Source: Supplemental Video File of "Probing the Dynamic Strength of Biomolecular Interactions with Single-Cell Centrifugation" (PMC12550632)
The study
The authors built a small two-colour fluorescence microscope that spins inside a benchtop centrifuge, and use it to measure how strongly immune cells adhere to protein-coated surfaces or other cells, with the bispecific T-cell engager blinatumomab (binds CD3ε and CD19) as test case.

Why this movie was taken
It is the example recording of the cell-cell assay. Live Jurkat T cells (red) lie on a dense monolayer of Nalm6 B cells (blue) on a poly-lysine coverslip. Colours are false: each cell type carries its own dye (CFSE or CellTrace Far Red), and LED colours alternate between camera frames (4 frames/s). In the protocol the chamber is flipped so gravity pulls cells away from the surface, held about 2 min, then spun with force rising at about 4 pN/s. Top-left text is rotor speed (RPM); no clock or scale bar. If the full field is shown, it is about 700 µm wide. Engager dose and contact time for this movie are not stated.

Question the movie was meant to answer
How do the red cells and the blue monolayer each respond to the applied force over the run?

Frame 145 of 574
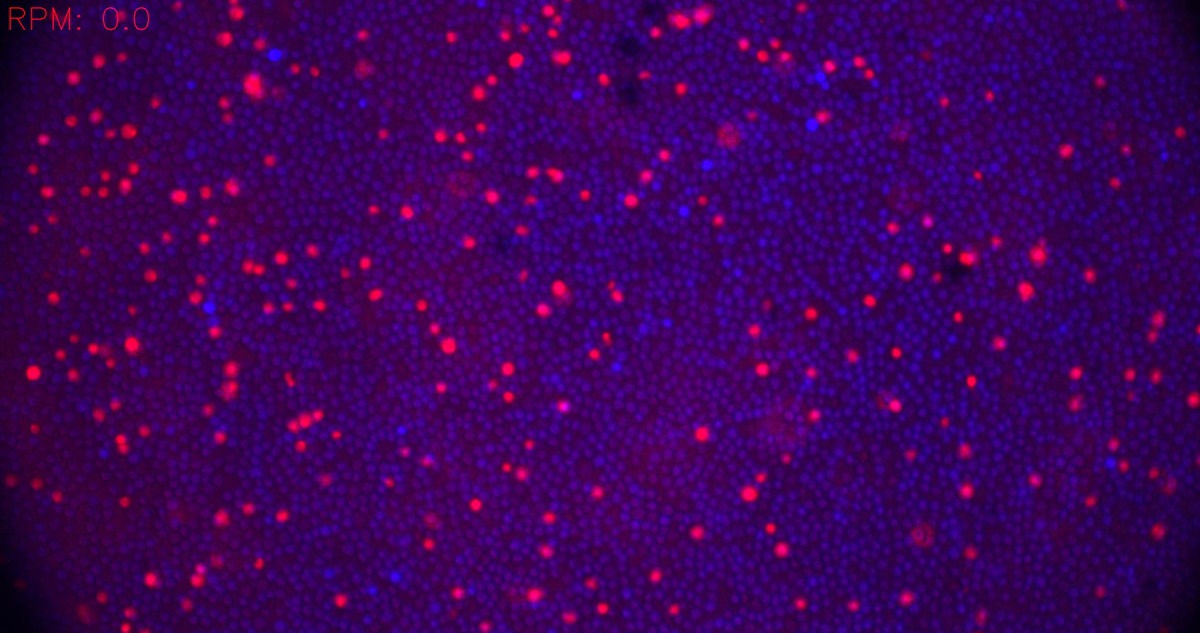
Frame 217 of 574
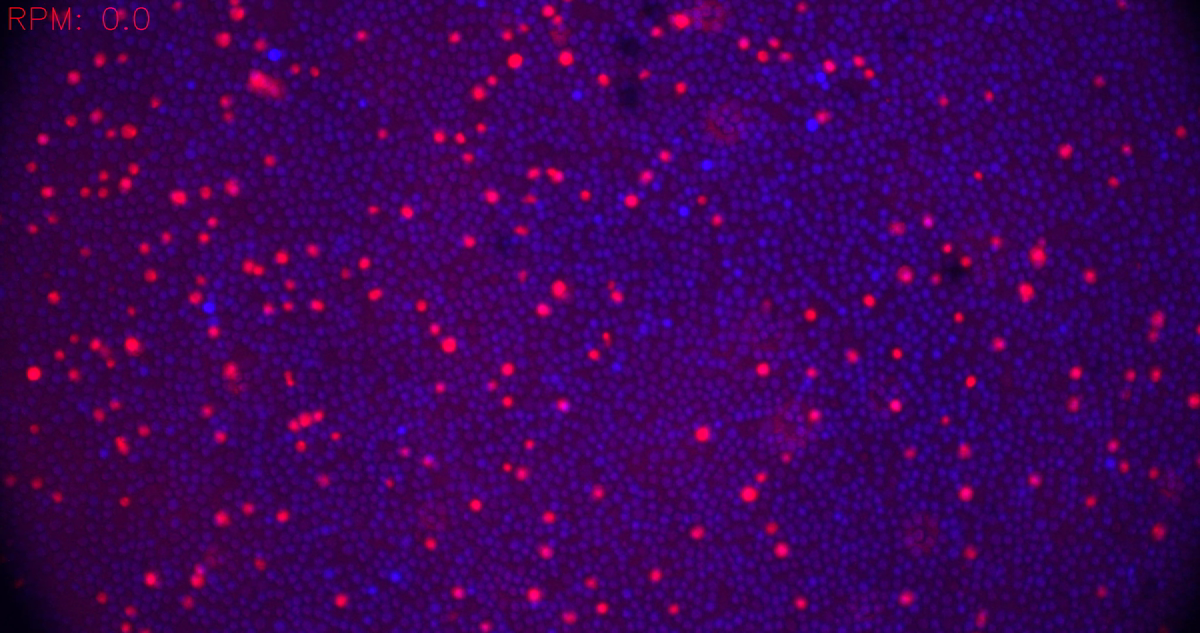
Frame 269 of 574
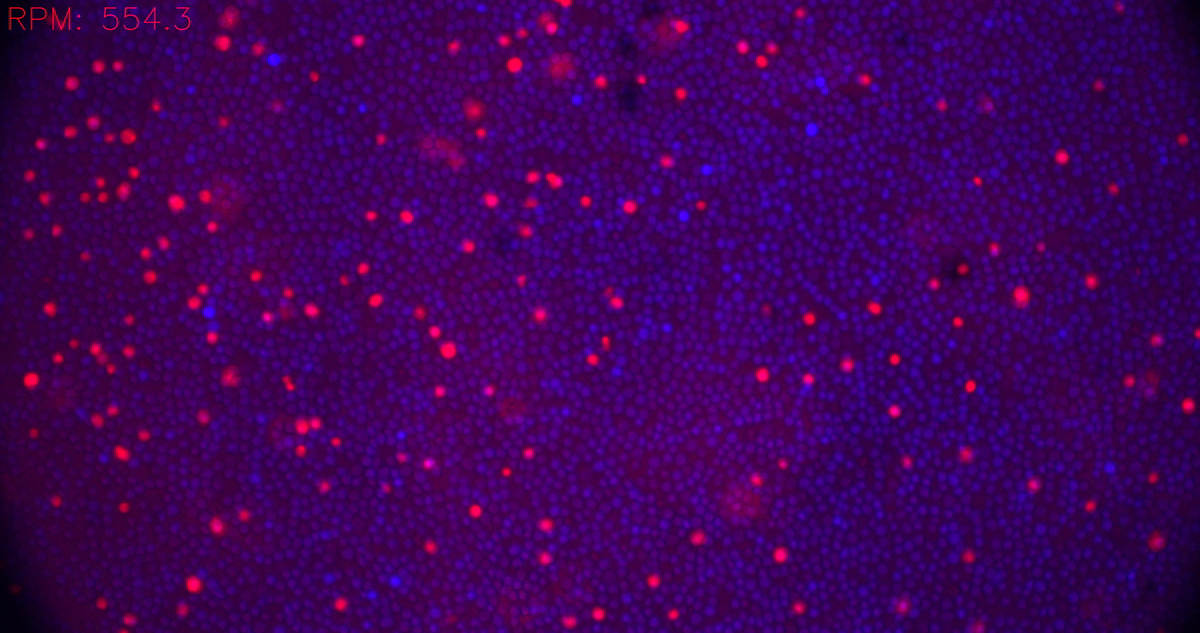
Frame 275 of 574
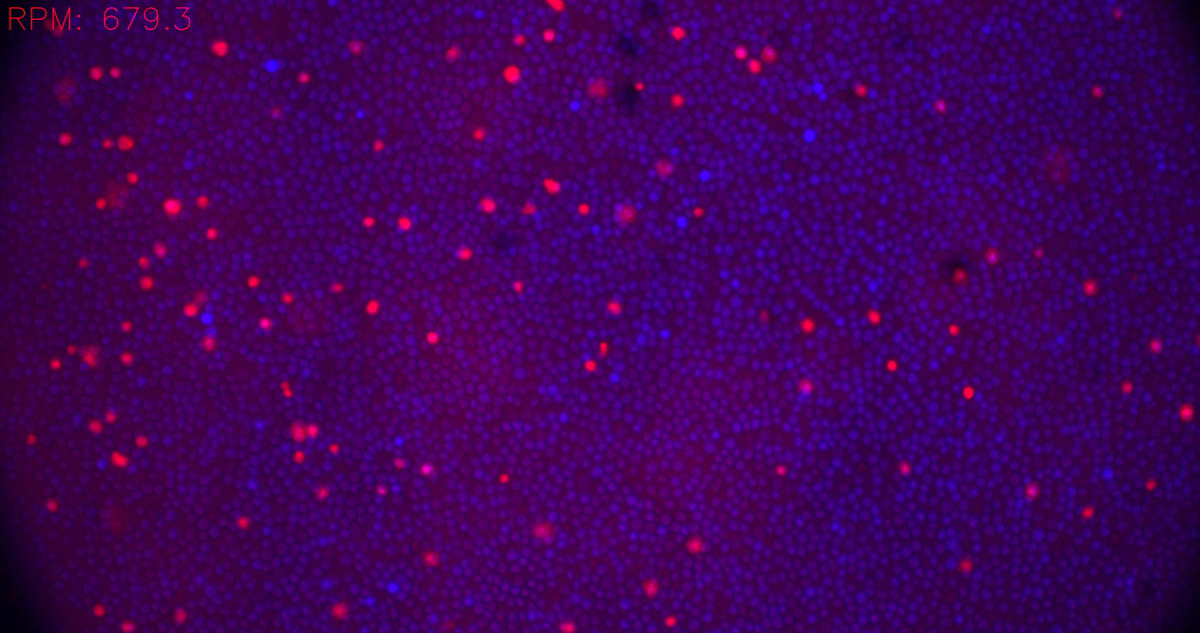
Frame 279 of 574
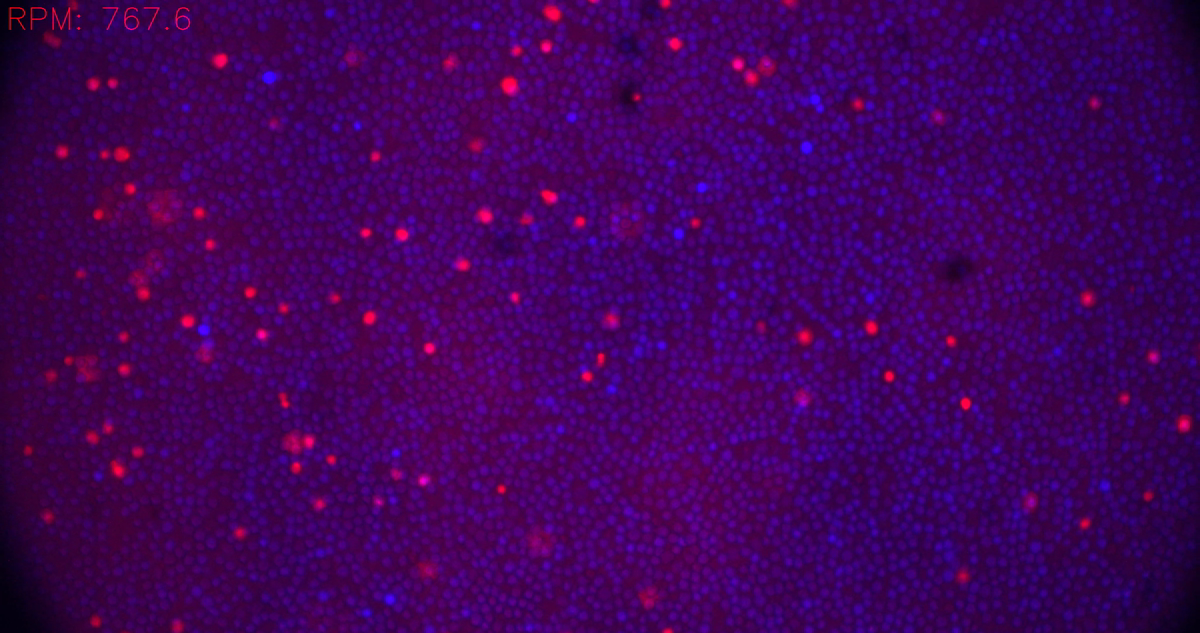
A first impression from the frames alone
Some T cells lifted off but stayed suspended for about a minute under gravity alone. Seen: the large T cell softens around frames 115-131, then widens only slowly as a ring-like halo. It is still recognisable at frame 262, almost in place, and gone by 269 once the rotor turns. A neighbouring T cell goes from fairly sharp (frame 164) to nearly invisible (about frame 213-229). At least one other halo in the lower middle barely changes from 148 to 262. Established: a free lymphocyte should sink several micrometres per second, and tether extrusion in leukocytes usually needs tens of piconewtons, far above a cell's buoyant weight. Inference: fast extrusion from the membrane cannot easily explain this. Options are a pre-existing thin link such as a long microvillus, nanotube or DNA strand, a tether with an unusually low threshold, or a nearly neutrally buoyant (swollen or dying) T cell. The notes develop tethers mainly from the spin phase.

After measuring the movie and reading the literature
Some freed T cells sink unusually slowly
After the chamber is flipped, a few T cells leave the B-cell lawn but sink about four times more slowly than some others, for a reason not tested here (low cell density fits the best-measured cells), and one small clump stopped about 37 micrometres below the lawn and hung there until the rotor started.

The cause could not be tested: this is one movie with no density, viability or membrane stain, and no bare-glass control. What follows separates what is seen from what is inferred.

Seen: when the chamber is flipped, some T cells leave the B-cell lawn but sink very slowly. The large upper cell begins to blur around frame 95-115 and spreads steadily into a halo until the rotor turns. Its total light is conserved, so it is moving out of focus, about 0.55 um/s for about 75 s by geometry. Of 237 leavers only 31 single cells could be measured cleanly; they sink at 0.48-2.35 um/s, and six are below about 0.63. Four of those six are steady; one slows and one is noisy. Across all 31, 19 are steady, 7 slow by more than 30% and 5 speed up, so steady sinking is common but not universal.

The first reader thought of a thread. For the large cell and the lower halo, a thread of fixed length fails because they never stop. Rotor start adds a force step: a cell held back by a threshold link should jump to the free rate, yet these two stayed at 0.28-0.46 of the rate of two free cells in flight. If the displayed rotor speed lags by one frame, both they and the free cells sink roughly in proportion to load, as low-density cells would. Without that assumed lag all fall short. A third slow cell is intermediate, a fourth (T) resists load at every setting and may be linked or slowed near the lawn, and a fifth is too noisy. So low density is favoured for two cells, about 55%, and a viscous link cannot be separated from it. Neutrophil tether thresholds of 35-45 pN are about a hundred times the stated 0.3 pN weight.

Two objects do stop. One is a bright clump that stays near focus, probably still gripped by one member. The other is the barely changing halo: by fit flat from frame 89, and by an independent area measure flat from about frame 130, until rotor start. It is one case with overlapping halos; a weak strand is plausible, not shown.

The paper's Figures 1, 2 and 5 show the setup and bound counts, and the analysis assumes one size and density. It acknowledges variability but does not report sinking. If A and C are indeed light, their nominal force would be too high (inference). Interest is modest.

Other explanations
1. Force-threshold membrane tether, A and C (about 5%): neutrophil threshold about 35-45 pN versus about 0.3 pN weight; no release at the force step.
2. Fixed-length link, A and C (about 8%): predicts a plateau; none seen.
3. Viscous link, A and C (about 17%): steady slow speed and proportional force response look the same as low density here. Needs about 0.6 pN s/um (inference), well below reported 2*pi*1.8 plus threshold.
4. Local flow, A and C (about 10%): fluid does move, with 12-25 px lateral kicks at rotor start and slow drifts before; opposed by A versus B and by fast and slow late leavers coexisting.
5. Other, A and C (about 5%).
6. Cell T: a link that resists load remains open, since it lags at every setting tried (1 of 4 usable slow cells). It is also the shallowest, so lawn-proximity drag is not excluded.
7. The 7 of 31 leavers that slowed by more than 30%: could be links, haze overlap or fit loss in dim cells; not resolved.
8. S: link or strand, snag on debris, or overlapping halos of two or three cells. It moved 0.26, 0.22, 0.13, 0.15 px/frame/g at rotor start, then about 0.05; the late fall-off is not free sinking, or is haze.
9. H: cluster still gripped by one member; likely ordinary.
10. Lid contact: unlikely, about 37 um deep in a chamber of several hundred um (inferred from 20 ul and 7.5 mm bore). Fading, drift: excluded for A and C.

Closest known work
Nearest opened: PMC12550632 (source; opened): same movie, acknowledges size and density variability, does not measure sinking. What is left as new: the within-movie spread of sinking speed (31 cells) and one hanging clump.
PMC8230032 (opened at passages): neutrophil tethers, threshold about 35-45 pN, up to about 20 um; same idea of a cell on a thread, but forces about 100x a cell's weight and pulled by flow or probes.
Not opened, abstracts only: PMC3656870 (monocyte tethers, AFM), PMC12680032 and PMC9090323 (single-cell buoyant mass and dry mass density vary), PMC5382175 (density from sinking speed, polymer particles), PMC13237313 (nanotubes by cell dislodgement).
My searches returned no report of T cells hanging below a lawn at 1 g; they were few and limited to open-access titles and abstracts.

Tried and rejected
Went against my reading: (a) speed per g fell for all in-flight cells unless a one-frame RPM lag is assumed; (b) T undershoots at every lag and baseline; (c) 7 of 31 leavers slowed by more than 30%; (d) the speed-brightness trend is strong only in early leavers (Spearman 0.77, n=20; all 0.42, n=32 including the clump; the 11 late singles 0.51, p=0.11); (e) the apparent two groups among late leavers (5 slow, 6 fast) were not tested statistically; (f) even fast cells sink at about half the 3.8 um/s expected from the authors' values.
Dropped: E track (flux collapsed), B after f190, A and C after f265, FAST891 at f265, (219,567) in the spin. My earlier wording that slow cells in general kept the same fraction of the fast rate was too broad: the range is 0.18-0.46 for A, C and (424,524), and 0.07-0.15 for T.

